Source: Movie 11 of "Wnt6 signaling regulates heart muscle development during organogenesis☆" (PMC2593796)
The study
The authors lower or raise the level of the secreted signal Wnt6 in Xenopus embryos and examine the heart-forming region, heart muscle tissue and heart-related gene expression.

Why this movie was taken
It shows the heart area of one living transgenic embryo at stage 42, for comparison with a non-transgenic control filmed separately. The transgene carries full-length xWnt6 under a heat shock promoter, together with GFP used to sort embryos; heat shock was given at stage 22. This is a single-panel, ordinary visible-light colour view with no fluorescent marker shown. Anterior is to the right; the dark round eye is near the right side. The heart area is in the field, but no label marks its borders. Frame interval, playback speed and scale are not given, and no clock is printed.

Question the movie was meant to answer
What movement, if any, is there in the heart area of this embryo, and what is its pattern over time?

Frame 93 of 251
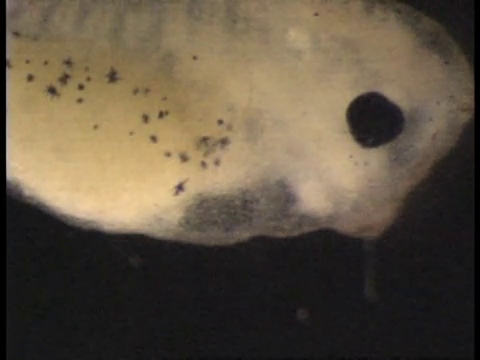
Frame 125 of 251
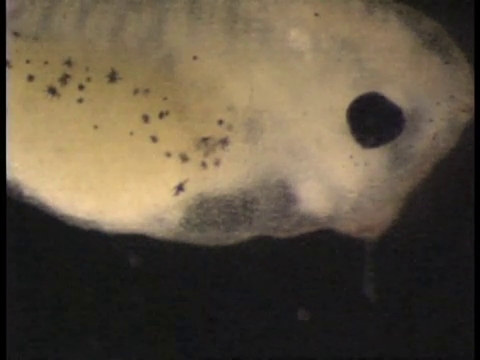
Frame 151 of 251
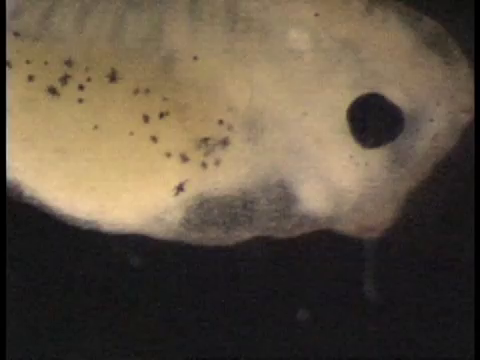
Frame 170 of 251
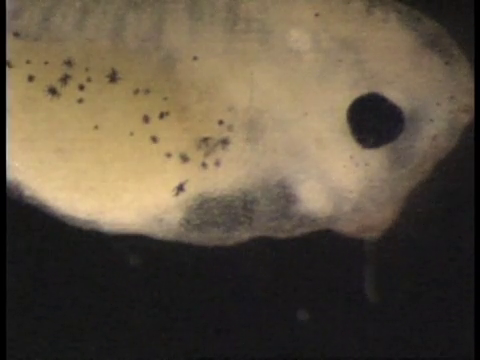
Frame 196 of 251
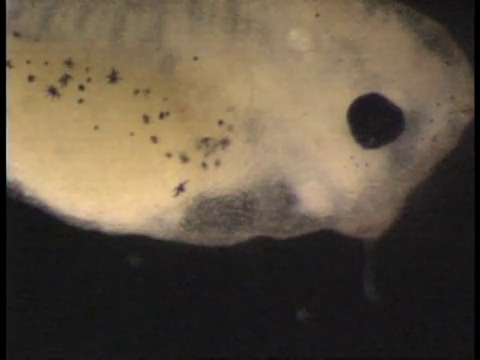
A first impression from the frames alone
Possible very weak local beat near the control's pace, although no chamber visibly pumps. Seen: in the sheets the dusky tissue and ventral body wall look unchanged throughout. Earlier frame-by-frame notes, not verifiable by eye here, report a pulse every 18 frames or so (brightness change under 1%), against about 17 frames and about 20% in the separately filmed control. Known: a pacemaker can keep near-normal rhythm even when little muscle contracts. Inference: Wnt6 excess may leave pacemaker or inflow tissue working while ventricular myocardium is scarce, so rate and output would come apart; a weak or hidden ventricle is equally possible. Caution: the suspected 25-to-30 frame conversion repeats about every 6 frames, so an 18-frame rhythm could be three such cycles. Dim times from 108 to 217 average close to 18, so this artefact is not firmly excluded.

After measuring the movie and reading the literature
A faint but regular beat in "silent" heart
In one tadpole with extra Wnt6, whose heart the paper says does not beat rhythmically, a tiny spot above the heart cavity darkens and lightens about 97 times a minute, close to the control tadpole's pace but about thirty times weaker.

The paper says this Wnt6-overexpressing tadpole has no rhythmical heartbeat, only a faint tremor. The first reader suspected a weak regular pulse but feared a video-conversion artefact. In this one embryo the pulse is real. Which part of the heart makes it, and why it is so weak, could not be tested.

The file repeats a frame about every six, as do the others checked. I removed the repeats and asked at every point how well one steady rhythm explains the brightness. One spot stood out, at the upper edge of the dusky heart cavity below the gills: about 97 beats a minute, R2 0.48, against 0.21 for the strongest background point and 0.28 for the next tissue site. It was first under 7 of 7 filter settings, and matched random noise never exceeded 0.32 in 20,000 runs. Thirteen dips run through the whole film.

Several results cut the other way. Choosing the spot in the first half predicted the second half well (rank 6 of 10,080), but the reverse was weak (rank 40). The period alone cannot dismiss the artefact: exactly 18 frames fits the first two thirds as well as the best value, and only the last third departs. The case against the artefact rests on other facts: the trace is not tied to position in the six- or thirty-frame cycle, it survives removing both, and other regions do not share it.

The same method found rhythms in 5 of 5 other heart films: 106 and 134 a minute in two controls, 85 in the other Wnt6-excess tadpole, 115 and 66 in two knockdowns. Movie 11 therefore keeps near-control pace with a change of about 0.8% instead of 21-27%. These sizes are uncorrected for magnification, light and opacity. The nearly invisible form occurs in 1 of 2 Wnt6-excess films.

The likeliest reading is a very small or hidden beating heart, in line with the small myocardium in Fig. 3. The idea that inflow or pacemaker tissue is spared while ventricle is lost stays open: no chamber order is resolved, and planted pulses under about 1.5-3% in the dark patch were often missed.

Weak twitching hearts are known in Xenopus after myosin loss, and inert ventricles with calcium waves after another gene loss. What remains new is modest: a measured rhythm in an embryo reported as non-rhythmic. Calcium imaging with chamber markers in siblings would decide its source.

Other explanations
1. Frame-conversion artefact: about 2%. For: 18 frames fits the first two thirds as well as the best period. Against: no locking to the 6-frame cycle, survives duplicate removal, drifts to 19 frames late, and appears at one place only.
2. Codec keyframes or lamp flicker: about 2%. For: modulo-30 pattern 8.9% (below its 12.5% chance level). Against: amplitude 0.07 at 1.0 Hz against 0.53 at 1.61 Hz; not global; survives removal of the pattern.
3. Chance peak among many points: about 2%. For: reverse split rank 40. Against: noise model and 7 of 7 settings, forward split rank 6.
4. Passive blood or vessel pulsation instead of wall motion: about 15% within the real-beat reading; still needs a beating heart. Colour-neutral change gives no haemoglobin sign, not decisive.
5. Sizeable ventricle hidden by pigment or opaque tissue: not excluded. The ventral wall shows no consistent beat, 0.014-0.051 px, with x 180 and x 210 somewhat above their noise.

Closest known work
Nearest: PMC2786259 (opened), Xenopus tropicalis myh6 knockdown: about half without heartbeat, the rest with "faint twitching insufficient for blood circulation". Same: beat too weak to pump. Differs: contractile-protein loss; no rate in the passages read. Left as new: a measured regular rhythm in one Wnt6-excess embryo described as non-rhythmic.
PMC2593796 (source, opened): faint tremor, small myocardium; says not rhythmic.
PMC4990356 (opened): Xenopus adprhl1 knockdown, inert ventricles still carry calcium waves. Same: electrical rhythm separate from output; differs in gene and method.
PMC5815850 (opened): zebrafish, blocking Wnt/beta-catenin in heart muscle raises heart rate; loss rather than gain of Wnt.
PMC9363125 (opened): Wnt6 patterns pericardium against myocardium; no beat measurement in passages read.
PMC11406323 (opened): Xenopus tadpole heart rates counted by eye; no Wnt.

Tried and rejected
Map without local background subtraction and with sub-1 Hz drift included: spot not ranked first. With the band limited above 1.2 Hz it is first even without that subtraction. Vessel pulse wave: similar-frequency sites at gill and head had scattered phases; not claimed. Ventral wall tracking: no consistent beat. Colour sign of blood: none. Chamber identification by phase: failed. Excluding the artefact by period alone: withdrawn, since 18 frames fits the first two thirds.

